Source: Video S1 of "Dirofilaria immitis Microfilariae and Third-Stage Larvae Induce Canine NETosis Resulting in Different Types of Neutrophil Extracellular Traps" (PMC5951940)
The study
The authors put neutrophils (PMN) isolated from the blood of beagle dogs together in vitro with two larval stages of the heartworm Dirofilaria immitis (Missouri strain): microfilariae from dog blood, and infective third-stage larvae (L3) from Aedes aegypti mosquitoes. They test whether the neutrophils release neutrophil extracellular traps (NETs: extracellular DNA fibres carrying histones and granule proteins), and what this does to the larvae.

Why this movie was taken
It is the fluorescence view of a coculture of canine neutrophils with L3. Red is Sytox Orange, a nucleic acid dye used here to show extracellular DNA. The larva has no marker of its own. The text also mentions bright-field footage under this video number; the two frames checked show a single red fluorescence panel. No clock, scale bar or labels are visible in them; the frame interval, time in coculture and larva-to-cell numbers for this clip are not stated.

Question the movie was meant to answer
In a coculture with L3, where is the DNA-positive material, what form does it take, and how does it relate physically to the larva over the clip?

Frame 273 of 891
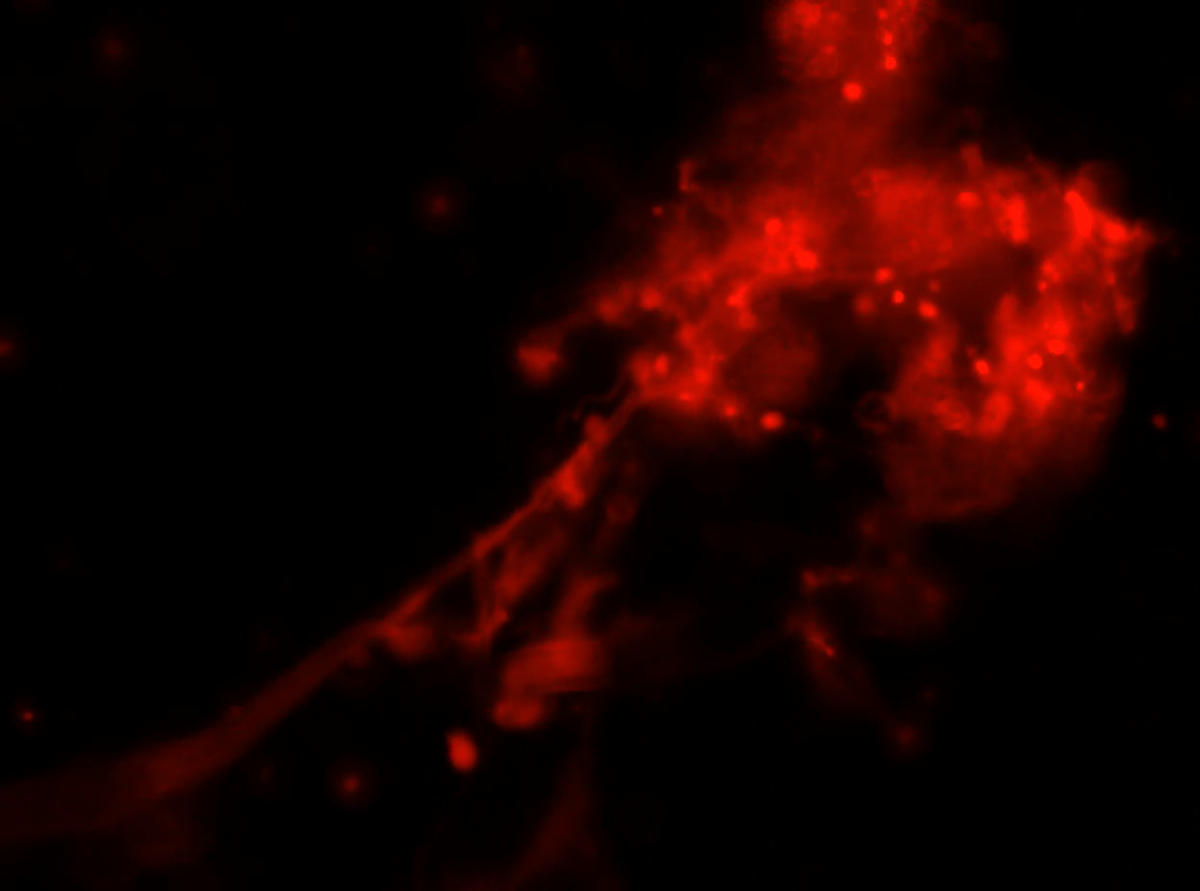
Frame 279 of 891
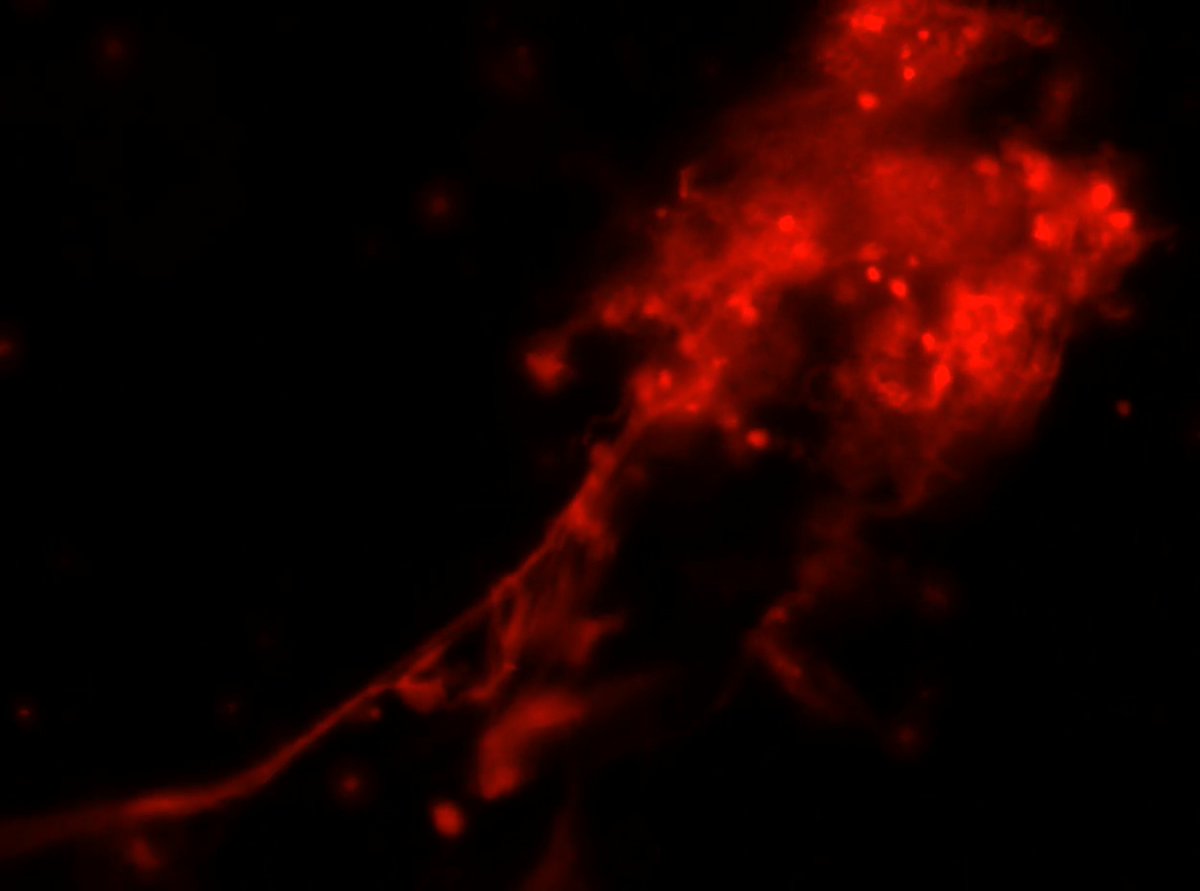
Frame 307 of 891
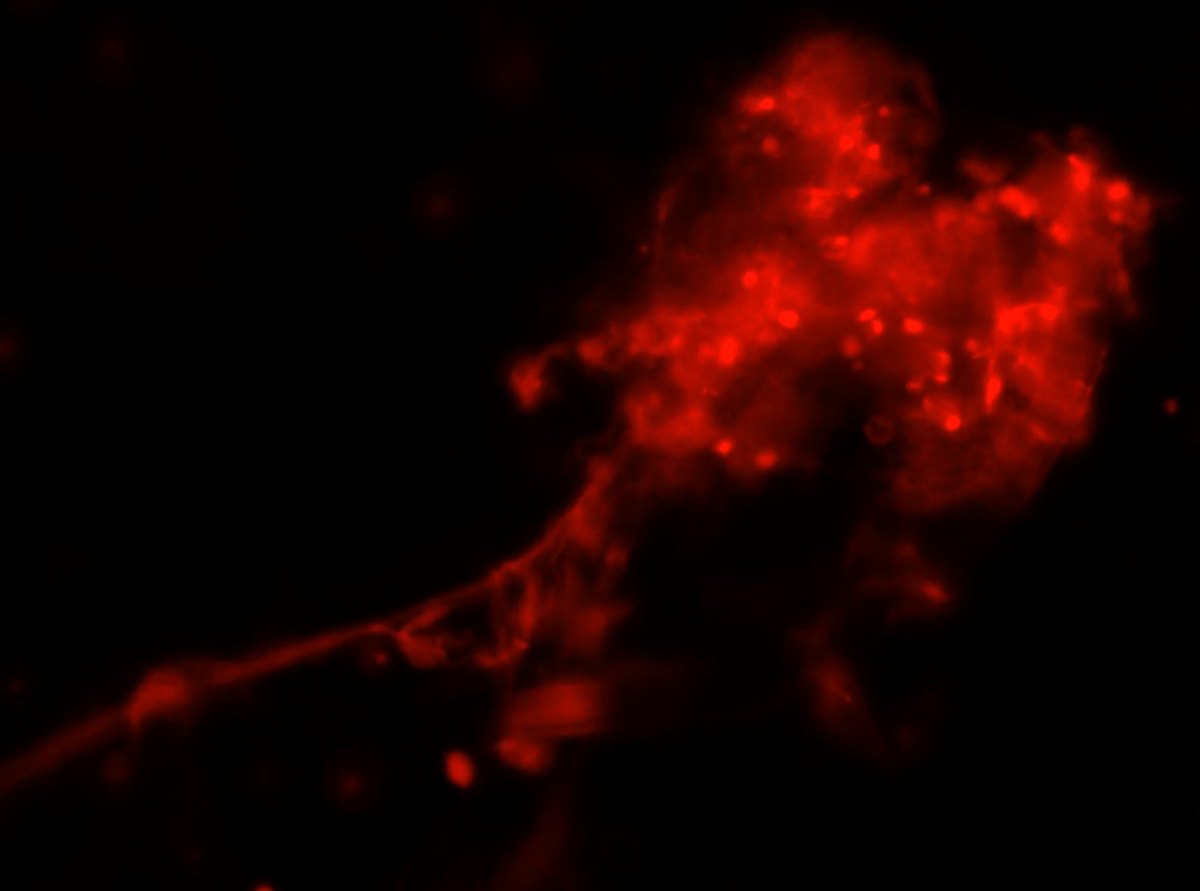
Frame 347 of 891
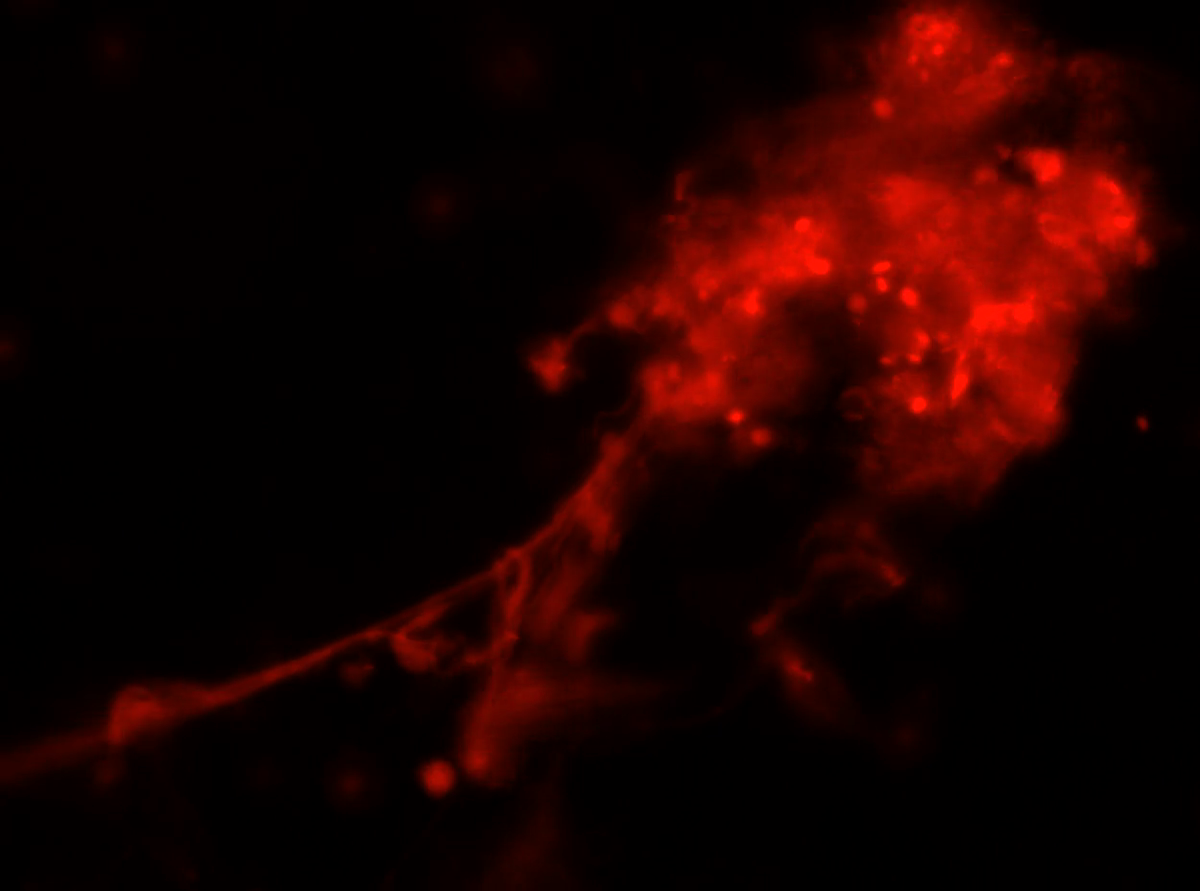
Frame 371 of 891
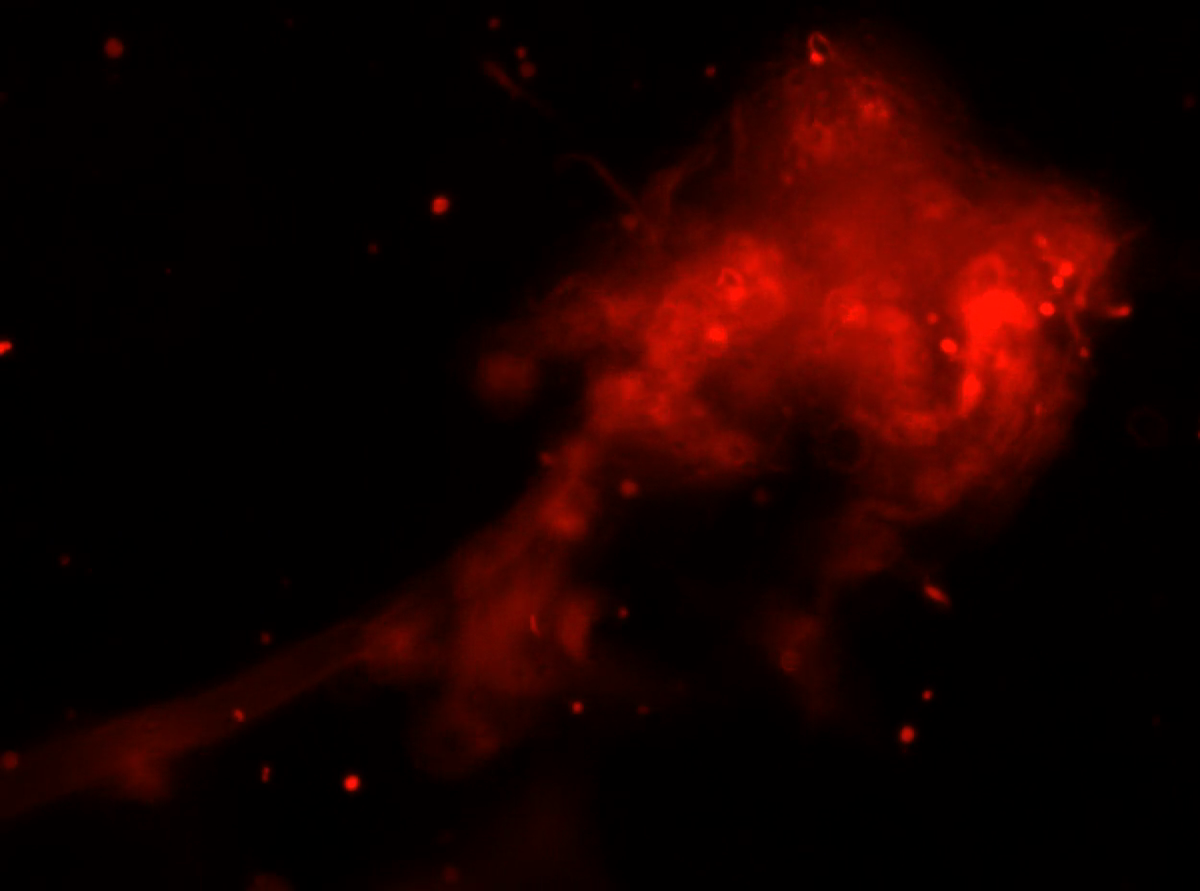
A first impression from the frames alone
The end that moves first alternates between the cord and the lobes. Seen, from the notes and frames: the cord whips before the upper lobe is hauled out (265–273). The upper lobe drops before the cord's fast upstroke (about 445–469). The cord leads again before the jerk at about 687, and the lobe leads again at 829–835 and 891. Passive stretch from a single pulling point should keep the same order. Established: nematode bends can travel along the body in either direction. Inference: the two ends may be attached at different points on one flexing larva, or pulled by two larvae. Local flow is a further alternative.

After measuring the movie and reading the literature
No set order in movements around trapped heartworm larva
In one film of DNA traps from dog neutrophils cultured with heartworm larvae, a DNA-stained cord and the lobes of a clump both jerk about, but of five strokes said to show them taking turns to lead, two are led by the cord and none clearly by a lobe, so turn-taking is not shown.

The clip shows Sytox Orange-stained DNA in a coculture of dog neutrophils with heartworm L3: a long cord, a veiled junction and a bright clump with upper and outer lobes. The larva is unlabelled. The proposal was that cord and lobes take turns to move first.

The tests that would settle the cause, bright-field body curvature in this clip and killed-larva or flow controls, cannot be run, since no such footage exists. The order itself can be tested, and it came out against the proposal. Of five claimed strokes, two are cord-led (265, constant focus, about six frames; 675, about eight frames, with a refocus over the onset). None is clearly lobe-led: at 445 cord and upper lobe start together; at 823-835 the outer lobe leads by at most 2-4 frames, peaks together with the junction and returns together; 891 is the last frame. Among ordered upper-lobe events 8 of 11 are cord-led (P=0.23), with six switches against 4.4 expected (P=0.22); the outer lobe gives 3 of 5 and two switches. The automatic pairing is imperfect: it scores the first stroke as synchronous.

The measure can see coupling. Two cord positions correlate at 0.79 and junction with inner lobe at 0.68, and an injected four-frame lag is recovered. Cord and lobes show no correlation above null once refocus and out-of-field frames are dropped. They are not independent, though: before frame 265 cord and lobe x-motion correlate at 0.46-0.49 without lag, and strict-threshold upper-lobe events cluster near cord events (P=0.017, uncorrected). Loose coupling with no reliable order is the fairest summary. Power is low, so a weak cord lead or weak alternation could be missed.

What drives the motion is inferred. A live larva is likely, by analogy with Video 3, where two worm arms protrude from one aggregate, and a microfilaria with two free ends in Fig. 1B. One larva with two attachments, two larvae, local flow, or a 'cord' that is really a DNA-coated body (compare Fig. 2D-F) remain open.

The source paper uses Video S1 only to illustrate entrapment; none of its six figures or three supplementary images plots this motion. The nearest precedent opened is H. contortus larvae anchored by NETs. Left as new is only a motion measurement of one clip, with a null result for alternation. The claim covers this one movie.

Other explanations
Overlapping, so percentages are not exclusive.
(1) One larva attached at two points, bends starting at either end: about 10%. For: Video 3 arms; C. elegans head and tail can oscillate separately. Against: 0 of 5 clear lobe-led strokes, no excess switching.
(2) Two larvae: about 10%. For: 10 L3 per sample in the paper's assays. Against: no outline seen; number unstated for this clip.
(3) One pulling point on the cord side, lobes following late: about 15%. For: A and C cord-led by 6-8 frames, 8 of 11 ordered upper-lobe events cord-led, event clustering. Against: 8 of 11 is P=0.23; B and D start within 4 frames; no consistent lag in correlations.
(4) Local flow or stage motion: about 5%. Stage motion excluded by two still specks; flow on suspended material is not.
(5) Refocusing: overlaps onsets in B and C, cannot explain A.
(6) The 'cord' is a DNA-coated larval body, not a bare strand: not excluded. Fig. 2D-F shows stain following a microfilaria's outline; Video S1 has no bright field to decide.

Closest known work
Nearest: PMC4661960 (passages opened), Haemonchus contortus L3 with bovine neutrophils, movies of moving larvae held by aggNETs with fine sprNETs as anchors. Same: live larva held in an anchored NET mass. Different: species, and no lead-lag of parts in the passages read. Left as new after it: only a per-region motion measurement of one D. immitis clip, with a null result for alternation.
PMC5234842 (passages opened): Brugia malayi microfilariae tethered in Sytox Orange-positive human NETs, on video; no movement order in passages.
PMC8406770 (passages opened): neutrophils and eosinophils inhibit Strongyloides ratti L3 motility.
PMC5780042 (passages opened): C. elegans head and tail can undulate at separate frequencies, including across different viscosities; a lead for plausibility, not tested here.
PMC11902130 (abstract only): eosinophil traps inhibit microfilarial motility.

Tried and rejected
Velocity cross-correlations with and without refocus frames, sliding windows, event-order counts, switching test, kymographs: none supports alternation. Raw Video 3 left-right correlation 0.75 is a whole-field brightness artefact: it vanishes without flashed frames. Far-cord ridge (x=25) leaves the field near 575-620 and 670, so x=75 was used for statistics; ridge jumps (e.g. 233, 395) were median filtered, not all certainly removed. E.g. the a check event at 393 falls at such a jump.

